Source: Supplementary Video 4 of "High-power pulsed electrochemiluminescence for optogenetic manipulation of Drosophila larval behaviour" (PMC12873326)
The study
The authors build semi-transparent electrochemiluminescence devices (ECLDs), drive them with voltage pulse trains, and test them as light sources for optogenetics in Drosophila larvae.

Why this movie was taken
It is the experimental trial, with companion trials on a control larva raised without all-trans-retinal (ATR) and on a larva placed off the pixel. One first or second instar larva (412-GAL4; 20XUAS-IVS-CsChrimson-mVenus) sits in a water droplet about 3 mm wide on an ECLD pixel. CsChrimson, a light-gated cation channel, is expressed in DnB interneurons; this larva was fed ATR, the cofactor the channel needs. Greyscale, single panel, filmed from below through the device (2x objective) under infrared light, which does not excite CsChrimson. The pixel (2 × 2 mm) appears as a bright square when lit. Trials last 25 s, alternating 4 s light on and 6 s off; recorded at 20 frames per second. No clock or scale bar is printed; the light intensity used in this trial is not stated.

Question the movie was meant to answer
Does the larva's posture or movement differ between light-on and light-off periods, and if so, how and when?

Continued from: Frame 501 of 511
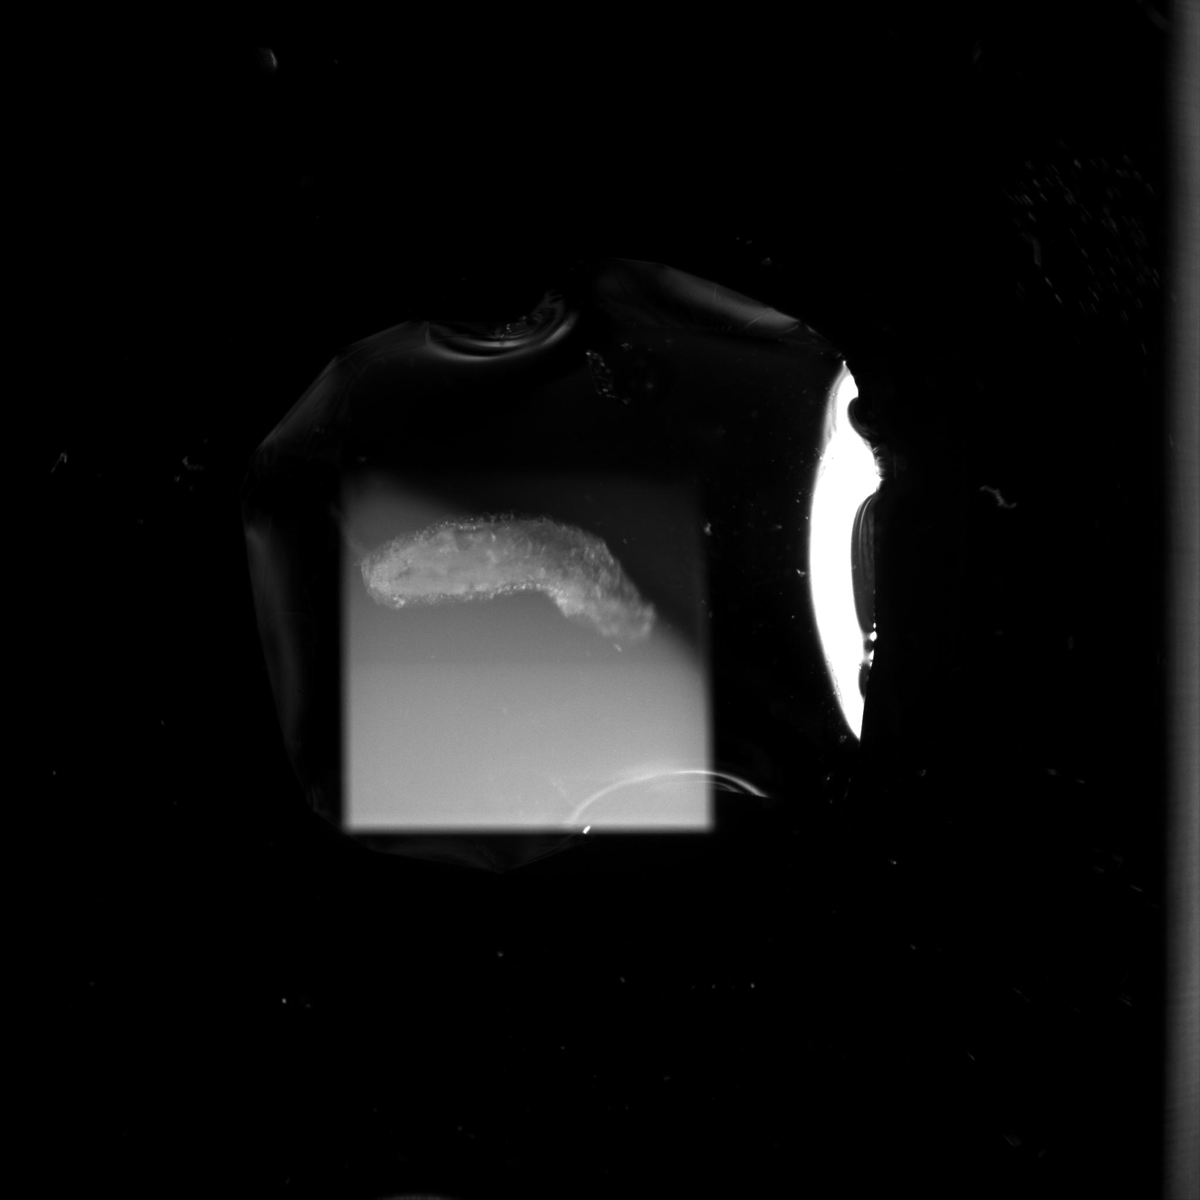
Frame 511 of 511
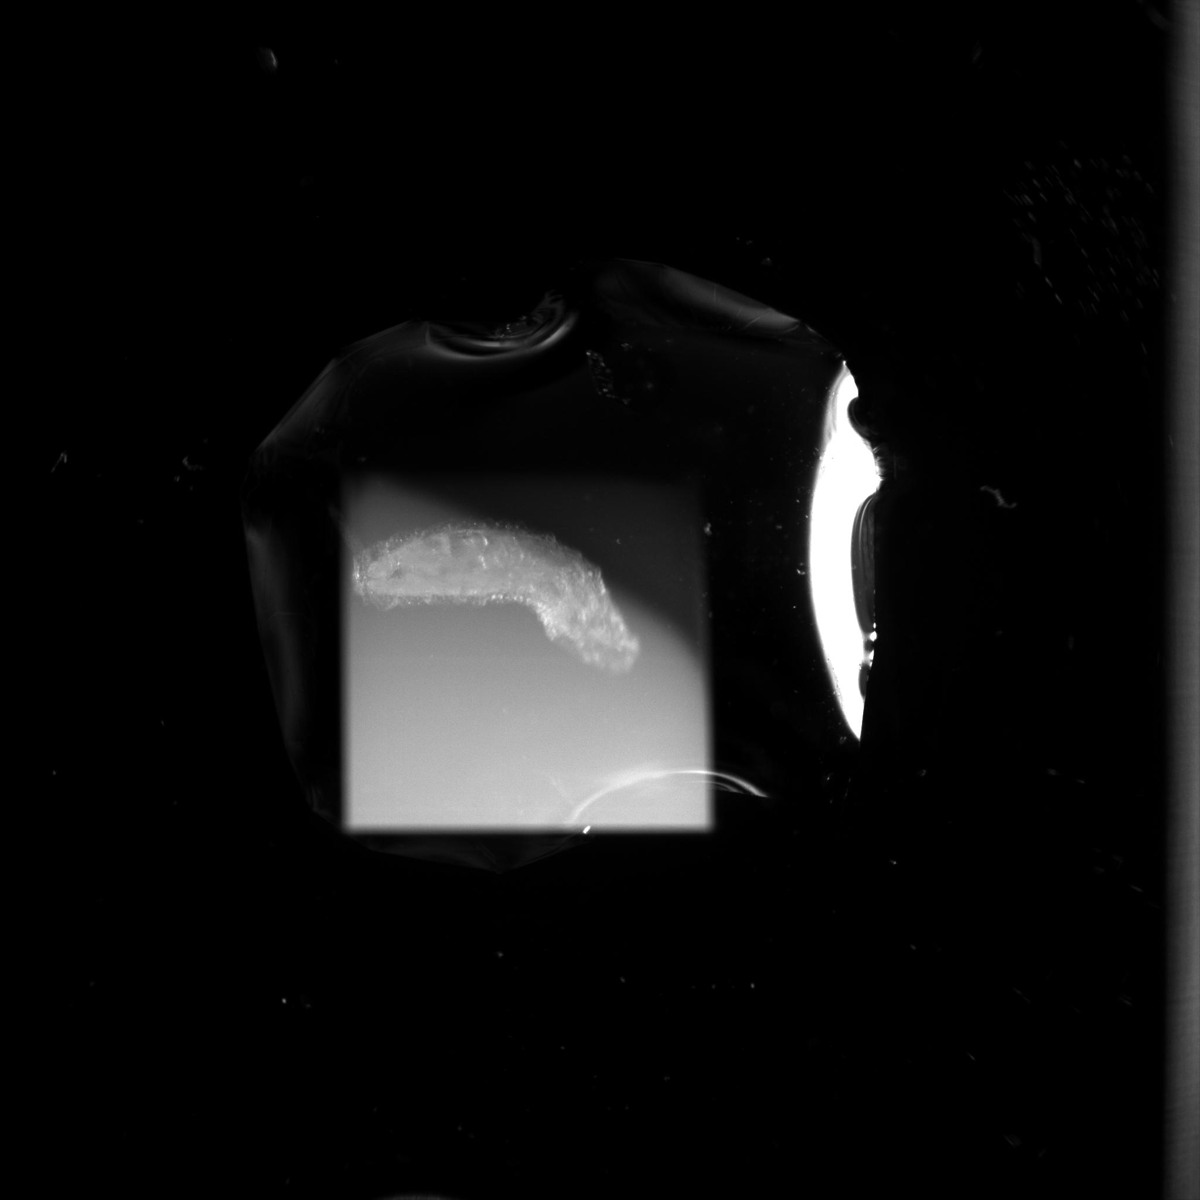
The larva deepens its existing bend during the first half second of the third pulse, but it has not formed the deep C seen before. The tapered half turns steadily toward the concave flank, moving its tip by roughly a tenth of body length, while the blunt end shifts only slightly outward. Folds bunch at the inner corner of the bend, consistent with muscles on that flank shortening.

CsChrimson-driven DnB neurons may be strengthening this bend, but it was already present in darkness, and the turning is under way within about 0.1 s of light-on without a clear jump in speed. Continuing spontaneous turning is therefore equally plausible.

Recording ends before this response can be judged. The two complete pulses remain the main evidence: deep, changing bends appeared within seconds of light and gave way to straighter postures in darkness. That supports light-driven bending in this larva, but excluding heat, visual or spontaneous causes needs the companion controls. No complete roll was resolved.

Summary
DnB interneurons promote the C-shaped bend of larval escape. In this larva, light should open CsChrimson, depolarise DnB cells and recruit motor circuits that shorten one flank of the fluid-filled body. In the dark (0–5 s) the larva was moderately curved and crept slowly. The first pulse came on at 5.0 s. Movement began at about 5.65 s and a C had formed by 5.95 s. The bend opened between about 7.0 and 7.6 s, closed and deepened, then opened again from about 8.75 s, before light-off at 9.0 s. The larva whipped through a brief S at about 9.7 s, was nearly straight by 10 s and formed no C in the dark. In the second pulse (15.0–19.0 s) movement began at about 15.65 s, an S came first, and a deep C formed by 17.5 s. The body then seems to have turned about its long axis, straightened near 18.4 s and formed a deep C with the opposite curvature by 18.7 s. In darkness it was nearly straight again by about 19.65 s. A fast, moderate dark burst came at about 24.2–24.9 s. The third pulse was cut off at 25.5 s.

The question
Yes, in this larva: deep C-bends formed only during light, in both complete pulses. Movement began about 0.65 s after onset each time; the deep C came at about 0.95 s and 2.5 s. Straighter postures with mostly slower movement followed in darkness. Frames 171, 357 and 379 show the bends; 245, 301 and 485 show the dark postures. Frame 381 shows a C persisting just after light-off.

The evidence is limited: two complete pulses, one animal, a first bend that opened before light-off, and fast movements in the dark (just after the first pulse, and frame 499). The companion movies help only partly. The larva without ATR bent moderately in both light and dark and formed no comparable deep C, which favours CsChrimson over heat or vision. The off-pixel larva hardly moved at all, lit or dark, so it says little about an active animal. The larvae filmed without light stimulation (Videos 1 and 2) also formed strong C-shaped bends on their own. A C-bend alone is therefore not specific to DnB activation; the timing carries the case, and two pulses do not exclude chance.

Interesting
1. The body seems to rotate while bent under light. A dark longitudinal line comes and goes near the convex flank, and at about 17.85–18.1 s two parallel lines, probably the dorsal tracheal trunks, face the viewer. The lines are clear; the angle of rotation is not. The later reversal of the curve may be a half-turn or a true change of side. Marking the dorsal trunks and filming faster would decide.

2. Movement lagged light by about 0.65 s in both pulses, far longer than channel opening, yet the deep C came much later from a straight start. Circuit recruitment or weak drive could explain the shared lag; the head half began each pulse partly over a dim region or off the pixel. The lag is fairly sure, but dependence on starting posture rests on two pulses. Varying intensity, starting posture and which half is lit would separate these.

3. Strong bending came without a resolved complete roll. In other work, weak 412-GAL4 activation gave persistent bending, and stronger activation gave bending followed by rolling within several seconds (PMC5869015). Light too weak, pulses too short, or too little surface contact in the droplet could each stop a roll partway. This is a guess; comparing intensities, pulse lengths and substrates would test it.

